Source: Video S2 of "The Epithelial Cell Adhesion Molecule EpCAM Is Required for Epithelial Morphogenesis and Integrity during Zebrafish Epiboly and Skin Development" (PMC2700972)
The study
The authors use zebrafish carrying retroviral insertions in epcam, which encodes a transmembrane protein of epithelial cells, to test what the protein does in the early embryo and in the developing skin.

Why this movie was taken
It is part of a check on innate immune cells (leukocytes) in the skin. It shows a living, anaesthetised 2-day-old maternal-zygotic epcam mutant (lacking both the mother's and its own epcam products; allele hi2151 unless noted otherwise), embedded in low-melting agarose. A companion movie, Video S1, shows a wild-type embryo. Single panel, Nomarski (transmitted light) optics, 40x water immersion lens, no fluorescent marker. The field is the tail tip region ventral of the notochord, directly posterior of the flexure connecting caudal artery and caudal vein; anterior left, dorsal up. One photo every 30 s, played at 10 frames/s; 40 frames, so about 20 min if all photos were kept. No clock or scale bar.

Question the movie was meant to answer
Are innate immune cells present in the fin tissue of this mutant, how many, and how do they behave compared with wild type?

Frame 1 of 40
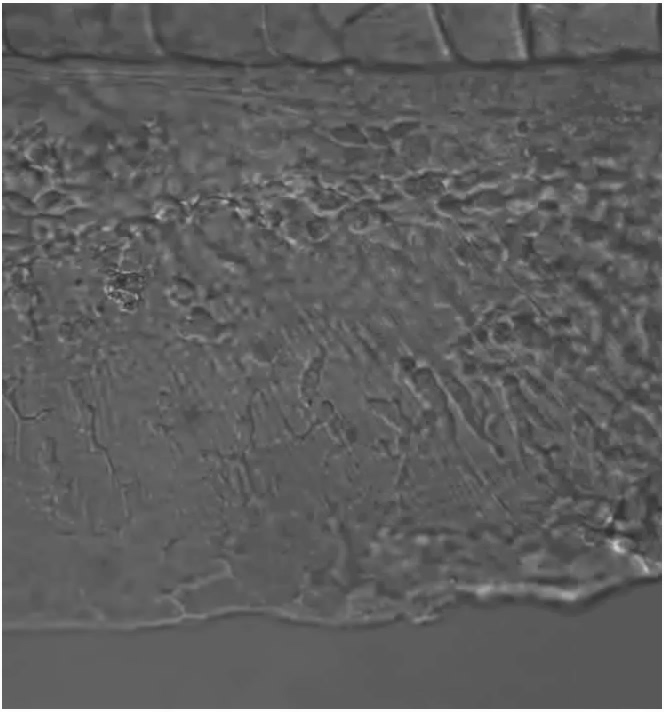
This is the tail tip of a living 2-day-old embryo. Large vacuolated cells of the notochord stiffen the axis along the dorsal side, and below it lies looser tissue just behind the turn from caudal artery to caudal vein. Ventral to that, the fin fold is two thin epidermal sheets, each with an outer periderm and a basal layer, enclosing a matrix with collagen-like actinotrichia and invading mesenchymal cells. In wild-type embryos, macrophages and neutrophils leave the blood and patrol this tissue, gathering where epithelium is damaged or infected. The movie asks whether skin lacking EpCAM, an epithelial adhesion protein, holds more of these cells or changes their behaviour.

The fin already contains many candidates. A coarsely granular cell or small cluster lies just below the axial tissue, with rounded cells beside it, and slender or branched cells spread through the fold. The granular one could be a leukocyte loaded with granules or debris, or a dying cell; some slender ones are probably mesenchymal, alongside the streaks of aligned fibres. Without a marker, crawling and shape change must separate them. The fin margin is smooth anteriorly but ragged and thickened toward the tail tip, perhaps reflecting disturbed epidermis, though one frame cannot show the cause.

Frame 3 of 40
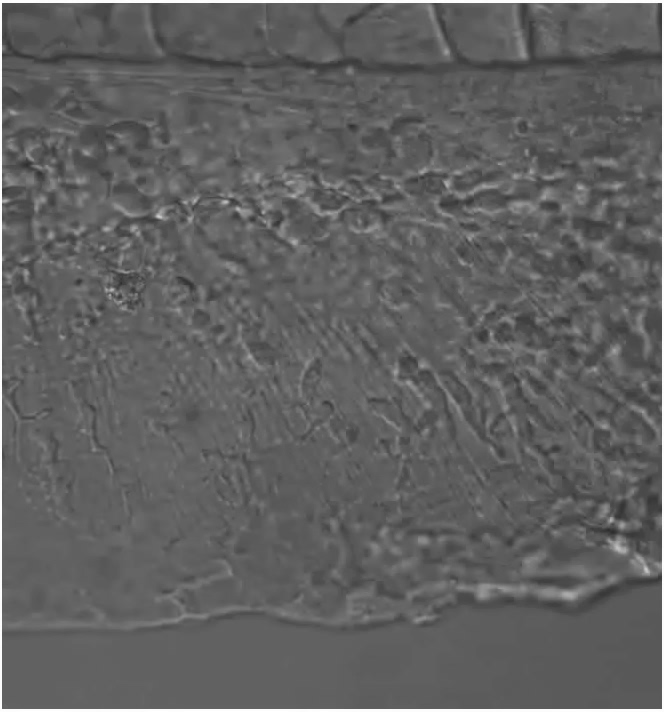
Blood is still circulating through the tail. Between the notochord and the fin, smooth oval cells appear, turn edge-on and are replaced by others from one photo to the next, too fast for crawling. They are most likely erythrocytes carried through the vessels near the artery-to-vein turn, so part of what I called loose tissue is vascular space.

In the fin, slower changes over about a minute hint at active cells. The granular cell stays put, but its contents shift from separate clumps into one compact, rounded mass. This fits a living phagocyte or granulocyte stirring its granules, though a dying cell or a small focus shift could look similar. Of its two rounded neighbours, the upper keeps a crescent edge while the lower loses its outline, perhaps by flattening or crawling out of the focal plane, as a leukocyte might. The branched cells and fin margin hold their shape, as expected of slower mesenchyme and epidermis.

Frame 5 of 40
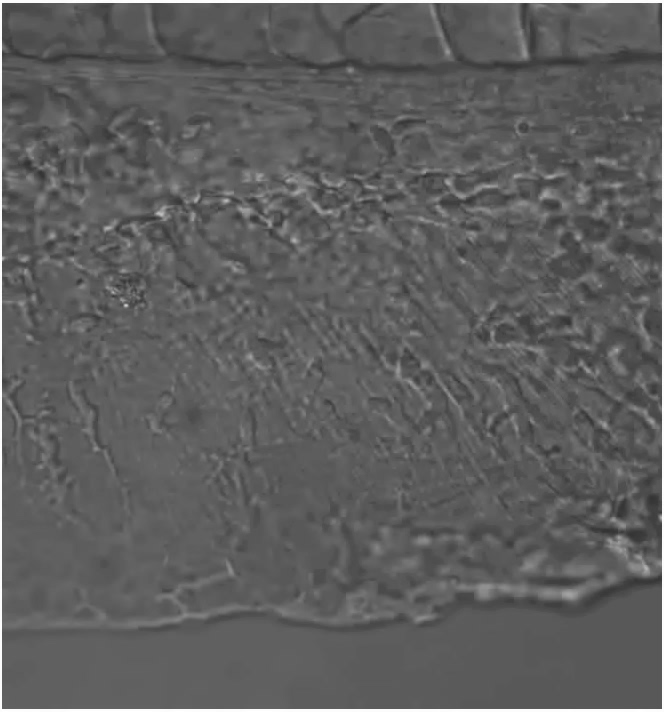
The granular cell stays anchored below the axial tissue while its contents keep rearranging and its surroundings turn over. Its upper rounded neighbour loses its crescent edge within one photo, leaving only a thin line, and the lower one has not returned. On the anterior-ventral side of the granular cell, a small oval profile appears in that same step and persists, becoming somewhat longer. A motile leukocyte moving into view or spreading could produce this, but no continuous path links it to the lost cells.

In the next step, slender cells across the anterior fin look thicker, while curved and hooked profiles farther posterior fade. So many simultaneous changes, along with a clearer notochord cell boundary, point to a slight focal shift, so I would not yet call them protrusions or migration. Oval blood cells continue to be replaced in the vessel, showing that circulation persists, and the ragged fin margin keeps its overall contour.

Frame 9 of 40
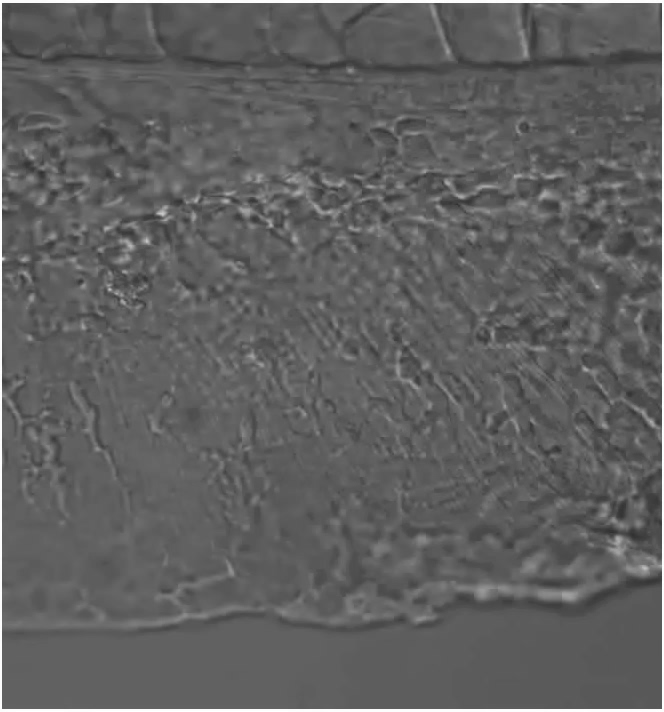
A few cells are now reshaping themselves while their neighbours hold still, the best sign so far of active, possibly immune, cells in this skin. The granular cell stays in place but changes from a compact round mass to an angular one with an irregular ventral edge. Between it and the axial tissue, strongly refractile, folded contours build up over about two minutes, probably a second cell spreading or ruffling against it. This would fit leukocytes clustering, perhaps around debris, but no cell can be followed arriving, and a dying cell changing shape is still possible. The small oval profile beside them has broken into a thin, beaded strand, so it was not a stable cell body.

In the anterior fin, a branched cell resolves from a beaded streak into a fork with two prongs, while the slender cell next to it barely changes. That contrast favours real protrusive activity over a focus shift alone, although motile mesenchyme could do the same. Erythrocyte-like cells still turn over in the vessel.

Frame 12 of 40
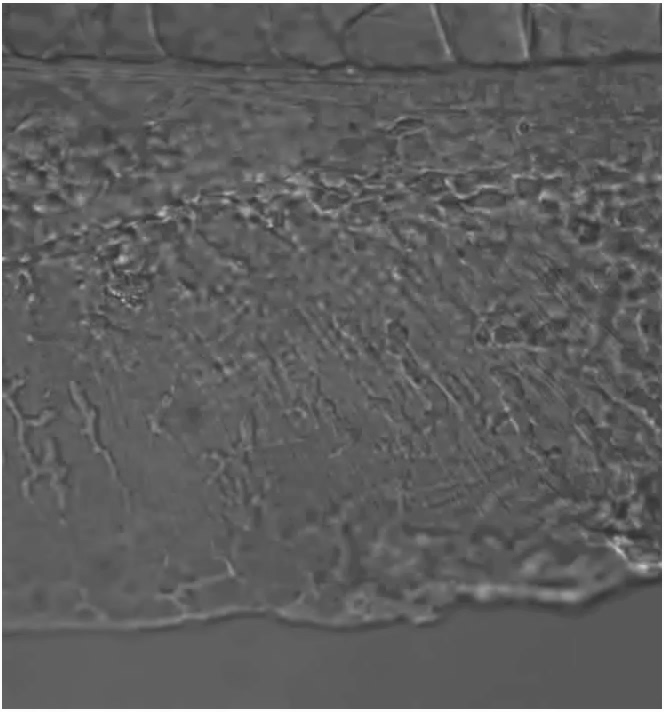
At least one cell in the fin is now shifting its body, which strengthens the case for motile cells in this mutant skin. In the middle of the fold, a spindle-shaped cell lying along the oblique fibres pushes a rounded bulge out of its dorsal end. The bulge becomes a distinct compartment while the older swelling behind it narrows, as in a cell pouring its contents forward along the matrix, though two overlapping cells could look the same. Farther anterior, another fin cell loses its bright crescent edge within a photo or so as a refractile, beaded streak appears about one erythrocyte length away, anterior and slightly ventral. This may be one cell taking a step, but no continuous outline links the two.

The anterior branched cell draws its loose beads into two smooth ventral limbs. As its dorsal beads clear, the side arm of a separate forked cell at the edge of view is exposed; that cell and the slender cell on the other side barely change, as expected of resident mesenchyme.

The granular cell stays put. The folds dorsal to it fade around a darker centre, consistent with ruffles being withdrawn, and the ventral strand widens into a small granular patch, perhaps the edge of a thin, spreading cell. Circulation continues.

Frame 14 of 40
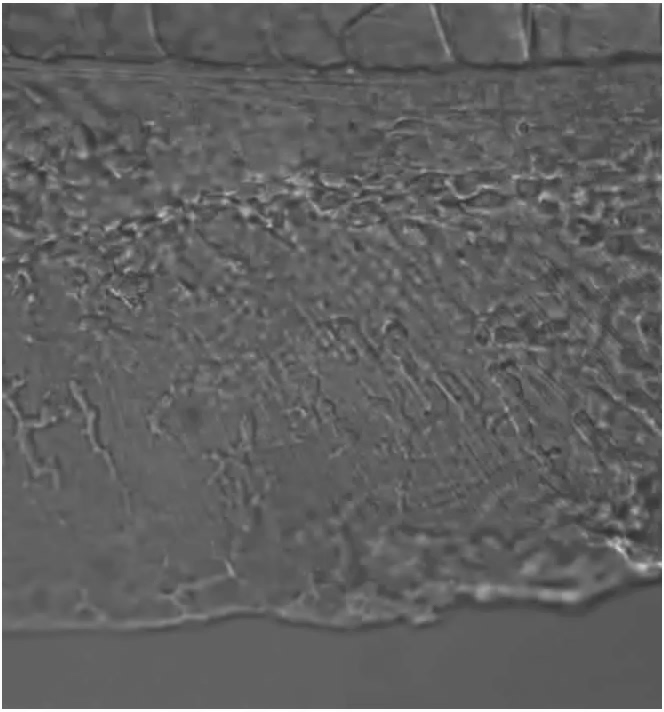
The anterior branched cell is moving its bulk from ventral to dorsal, between two neighbours that hold still. Its ventral limbs thin and drop out, leaving only a short bend. Beaded, refractile material meanwhile collects more dorsally, along the side arm of the forked cell at the edge of view, and reaches farther toward the slender cell. The forked and slender cells keep their own outlines, so this looks like a separate crawling cell using resident mesenchyme as a support, probably by protruding at the front and contracting at the rear. Because the bodies overlap, arm exchange between neighbours cannot yet be excluded.

The granular cell also stays put, but its coarse refractile grains give way to a smoother, darker centre with a bright ventral edge, and the folds dorsal to it break up. It may be flattening or redistributing its contents.

In mid-fold, several fibre-aligned cells gain sharp, rounded dorsal ends together in the last step, suggesting a slight focal change. The spindle cell's dorsal bulge keeps the position it had already gained while the body behind it continues to thin. Anterior to it, the beaded streak broadens into a faint granular patch beside a small hooked cell. Erythrocytes still pass through the vessel.

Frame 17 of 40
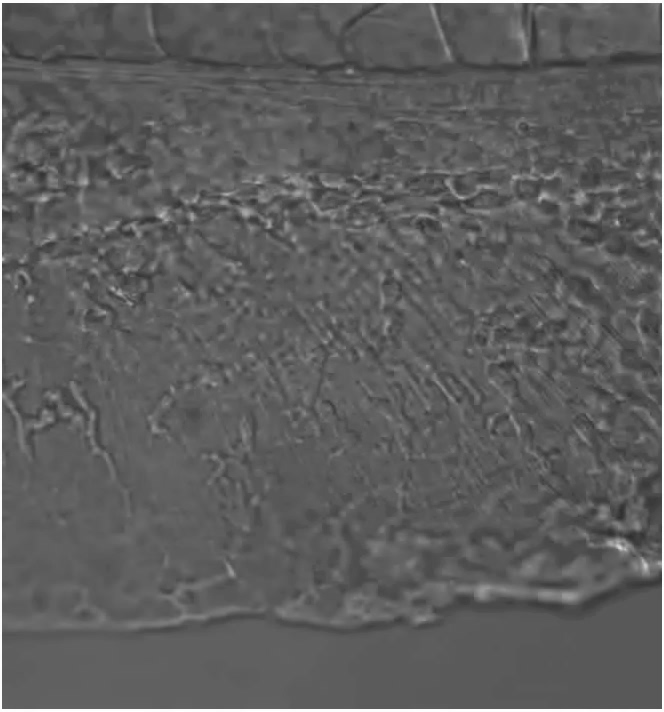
At least two cells are now travelling through this mutant fin, the clearest leukocyte-like behaviour so far. In mid-fold, the spindle cell advances toward the axial tissue: its dorsal bulge moves up, and within the last step a new rounded outline forms about one erythrocyte length beyond it, while the old body behind fades to a thin strand. Nearby fibre-aligned cells largely keep their positions. A leading bulge that pulls up its rear suggests actomyosin-driven crawling along the matrix, as in a macrophage or neutrophil, though shape alone cannot say which.

The anterior branched cell leaves its ventral position altogether. Its mass now forms a knobbly, beaded arch over the gap between the forked cell at the edge of view and the slender cell, and touches the latter. Both neighbours keep their shape, and the forked cell's ventral process is again seen alone, so one motile cell is probably crossing from one resident cell to the other.

The granular cell remains anchored, with a rounded outline sharpening dorsal to it. Ventral and slightly anterior to it, a granular patch gains a closed, rounded outline and shifts ventrally over these photos, probably a third motile cell rounding up.

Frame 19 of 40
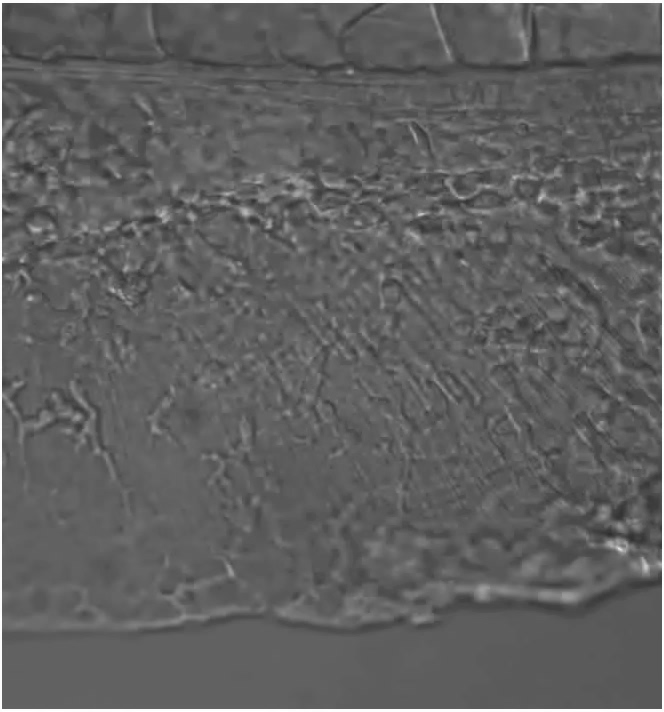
The cell that had rounded up just ventral of the granular cell moves off into the fin fold within a minute. Its closed outline breaks into fragments in one photo, and by the next, slender streaks lie deeper in the fold while a small granular patch lies to their anterior side. A leukocyte spreading and crawling away could do this at such a pace, but the breakup hides a continuous body, so two cells or partial passage out of focus remain possible. The granular cell does not follow: it keeps its bright ventral edge and turns coarser again, so its earlier smoothing was temporary.

In mid-fold, the spindle cell's new dorsal outline holds its place while the remains of the body behind it fade, probably a rear catching up during a pause.

The anterior branched cell continues its crossing. Its mass advances along the arch and piles up against the slender cell, where short knobs spread along that cell's side; behind it, the forked cell's side arm is still linked to it by a thick strand. The slender cell's ventral process does not move, which suggests that it serves as a resting support. New oval and edge-on blood cells show that circulation continues.

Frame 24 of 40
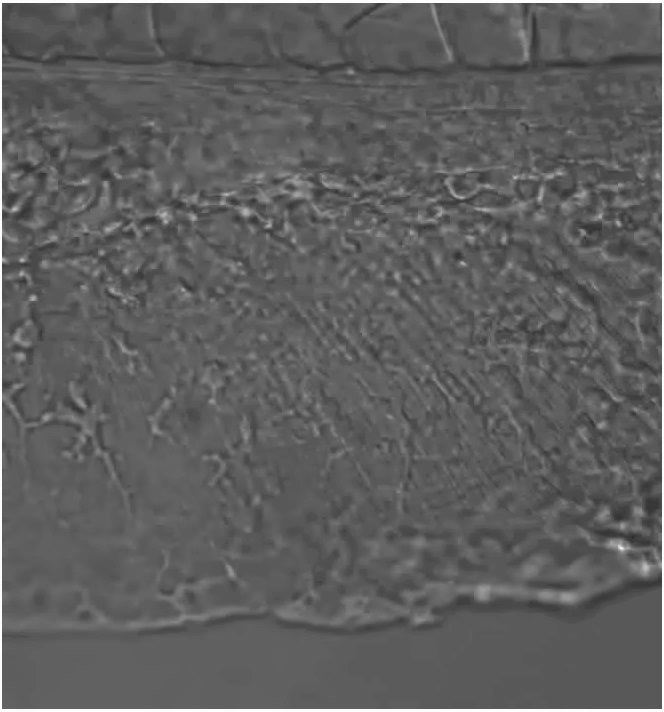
Another cell now behaves like a leukocyte. At the anterior edge of the fin, a rounded, refractile cell takes shape within about a minute ventral of the vessel, then persists and enlarges slightly. It could be a macrophage or neutrophil gathering itself after squeezing through tissue, but its route is hidden. A faint granular patch slightly posterior fades just before it appears, so local crawling is as plausible as exit from the blood.

The anterior branched cell completes its crossing onto the slender cell, where a star-shaped body sends out several short arms while the arch behind it is stretched toward a thinner strand. The slender cell's long ventral process stays in place beneath it.

Other cells also move. The streaks that left the granular cell's side join into an elongated body that creeps farther ventrally along the fibres. In mid-fold, the granular patch beside the hooked cell sharpens and sends down a short ventral process. The spindle cell's rounded dorsal outline fades over two or three photos, probably as it leaves focus or flattens. The granular cell stays anchored, and blood cells keep passing.

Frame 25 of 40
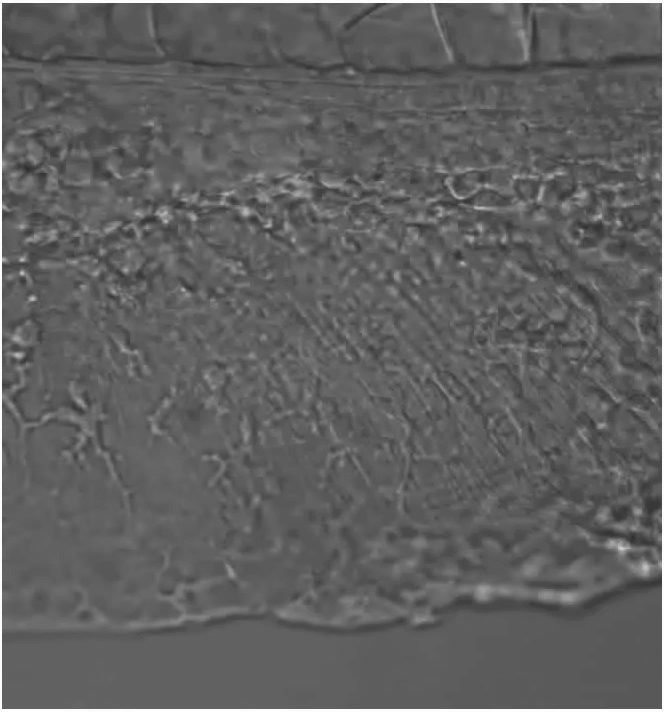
Circulation brings the main change in this single 30 s step. In the anterior vessel, the curved, edge-on blood cells along the ventral side are gone, leaving a smoother stretch of lumen, while oval and angular profiles now lie more dorsally. Replacement this complete within one photo fits erythrocytes carried by flow, not leukocytes crawling along the wall.

The rounded cell at the anterior edge of the fin stays in place but loses some of its sharp refractility and looks slightly broader, as a beaded extension beneath it becomes more continuous toward the branched cell's dorsal-anterior arm. It may be spreading again after rounding up, as a macrophage could, but a slight focus change is possible and contact is not established. Just ventral of the vessel, a rounded outline becomes clearer beside a fading granular patch; one photo cannot show whether a cell has moved there. The star-shaped branched cell holds its arms, so its remodelling is episodic.

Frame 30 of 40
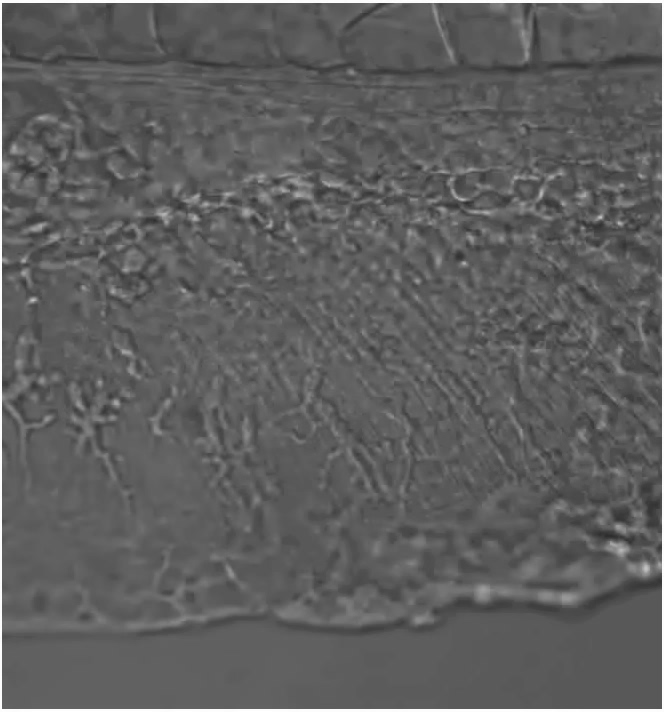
Several cells crawl through the fin together while the branched mesenchyme stays fixed. The star-shaped cell lets go of the forked cell at the edge of view by withdrawing its long rear arm, then builds short, bright, beaded arms on its dorsal and posterior side. The forked cell is left with the same short hooked arm it had before, and the slender cell's ventral process has not moved, so the star is probably a separate motile cell carried past both.

The rounded cell dorsal to them elongates ventrally, reaches the forked cell's dorsal arm and begins to spread sideways there. In other tissue of two-day zebrafish, macrophages likewise pass through round, star-like and elongated shapes within half an hour (PMC8115330), which would fit both cells.

In mid-fold, the granular, rounded body beside the hooked cell stretches into elongated strands and moves ventrally by more than one erythrocyte length. Posterior to it, a thick, ruffled body appears on a thin fibre-aligned strand and slides ventrally along it, as a leukocyte crawling on a resident process would. Movement along different courses argues against focal drift alone.

Just ventral of the vessel, two apposed rounded cells gain clearer outlines but stay put, while blood cells keep streaming past.

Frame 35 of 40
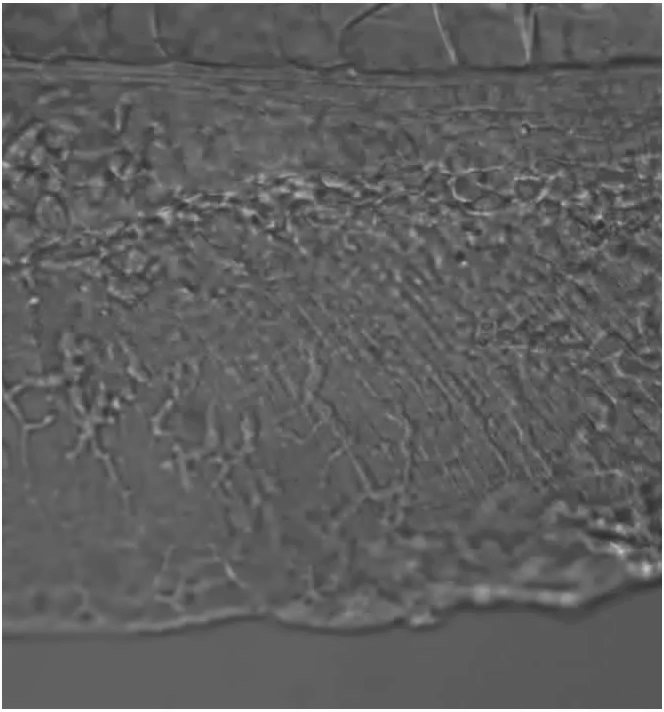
The travelling cells keep changing their supports, while the cells they cross stay in place. The elongated cell at the edge of view sends a thick arm sideways from the forked cell's dorsal tip. The arm reaches the dorsal end of the slender cell within about two minutes; there a knobbly column then grows while the bulk behind thins, so the cell is probably pouring itself across the gap. The earlier star-shaped cell concentrates into bright, beaded knobs on the posterior side of the slender cell.

Slightly posterior, the granular cell that had been stretching ventrally passes below the small hooked cell. It sends an arm across the intervening space, withdraws its dorsal trunk, and gathers more ventrally into a compact, cross-linked body. In mid-fold, the thick body sliding down its strand reaches the bottom, extends a bridge to the next branched cell and thins behind, as another transfer would look.

These moves, made over minutes by front extension and rear withdrawal, fit macrophages or neutrophils using mesenchyme and fibres as a substrate better than mesenchyme exchanging arms.

The apposed rounded cells below the vessel stay put. Elongated oval cells appear for one photo farther posteriorly, probably blood cells passing.

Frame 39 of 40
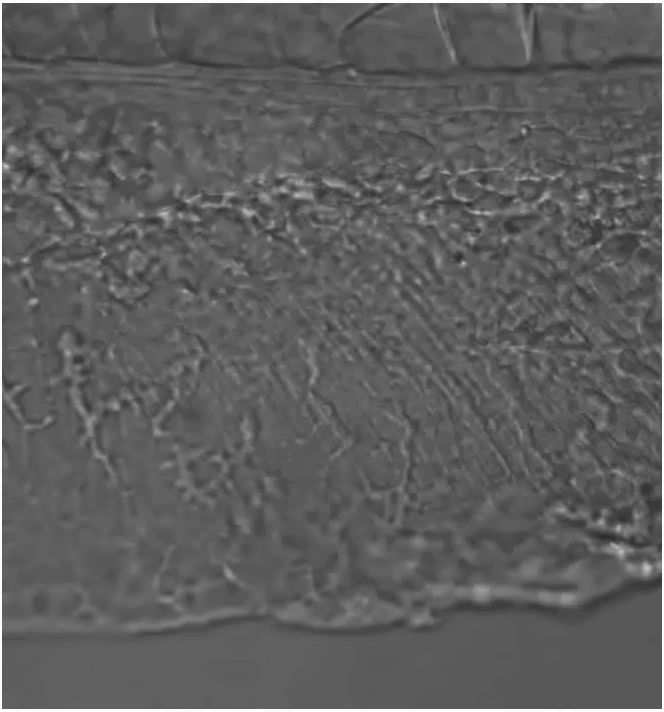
Transfers between supports are completed, and the resident cells reappear as they were. The sideways arm from the edge of view withdraws within about a minute or two, leaving the forked cell with its usual arms, while the cell that made it now stands as a knobbly column on the dorsal end of the slender cell. From the beaded mass just ventral of that column, an arm extends posteriorly toward the small hooked cell, so two motile cells probably overlap on the slender cell and their border is unclear.

Below the hooked cell, the cross-linked body moves slightly farther ventrally and spreads a fringe of short arms. In mid-fold, the trailing strand to the next branched cell thins and shortens, leaving a splayed, branched mass gathered at that cell's ventral end. Front growth with rear loss suggests actin-driven crawling, probably by leukocytes, while the hooked, forked and slender cells hold still as mesenchyme would. Without a marker, macrophages and neutrophils cannot be told apart.

The apposed rounded cells below the vessel stay put while blood cells are replaced every photo.

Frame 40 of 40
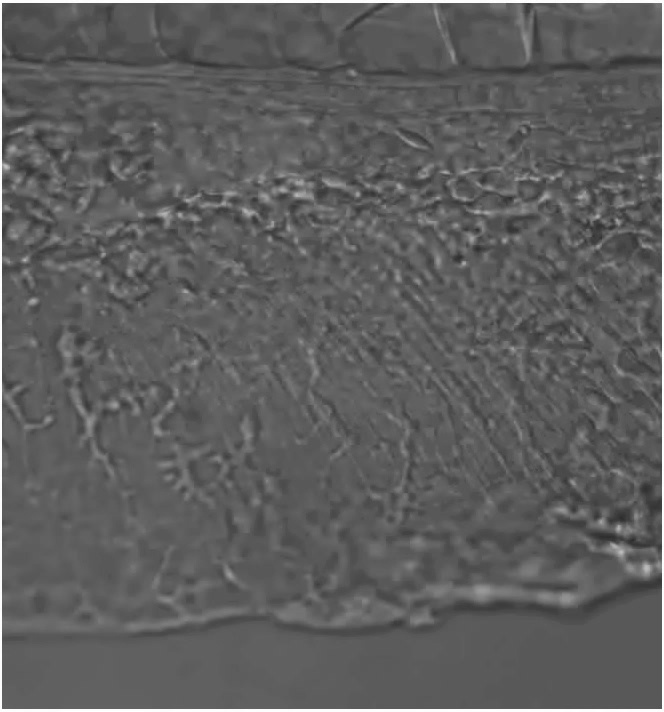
Blood flow and crawling-cell remodelling both continue through this last 30 s step. In the anterior vessel, nearly the whole set of blood-cell profiles is replaced, and a slender, edge-on cell sharpens farther posterior, probably an erythrocyte in the lumen. The two apposed rounded cells just ventral of the vessel keep their outlines, so they are not being carried by flow.

In the fin, the column on the slender cell broadens its dorsal end from a compact knob into a lobed head with gaps, so its condensed shape was brief. The beaded posterior arm persists and forms an arch with the small hooked cell, whose apparent dorsal extension fades. Below it, the cross-linked body shows more distinct short side branches. No body moves far in this single photo, but protrusions are renewed within it, probably by actin turnover. Together with the journeys of the preceding minutes, this fits macrophages or neutrophils probing between steps; the forked, hooked and slender cells, which do not change, remain the likely mesenchyme.

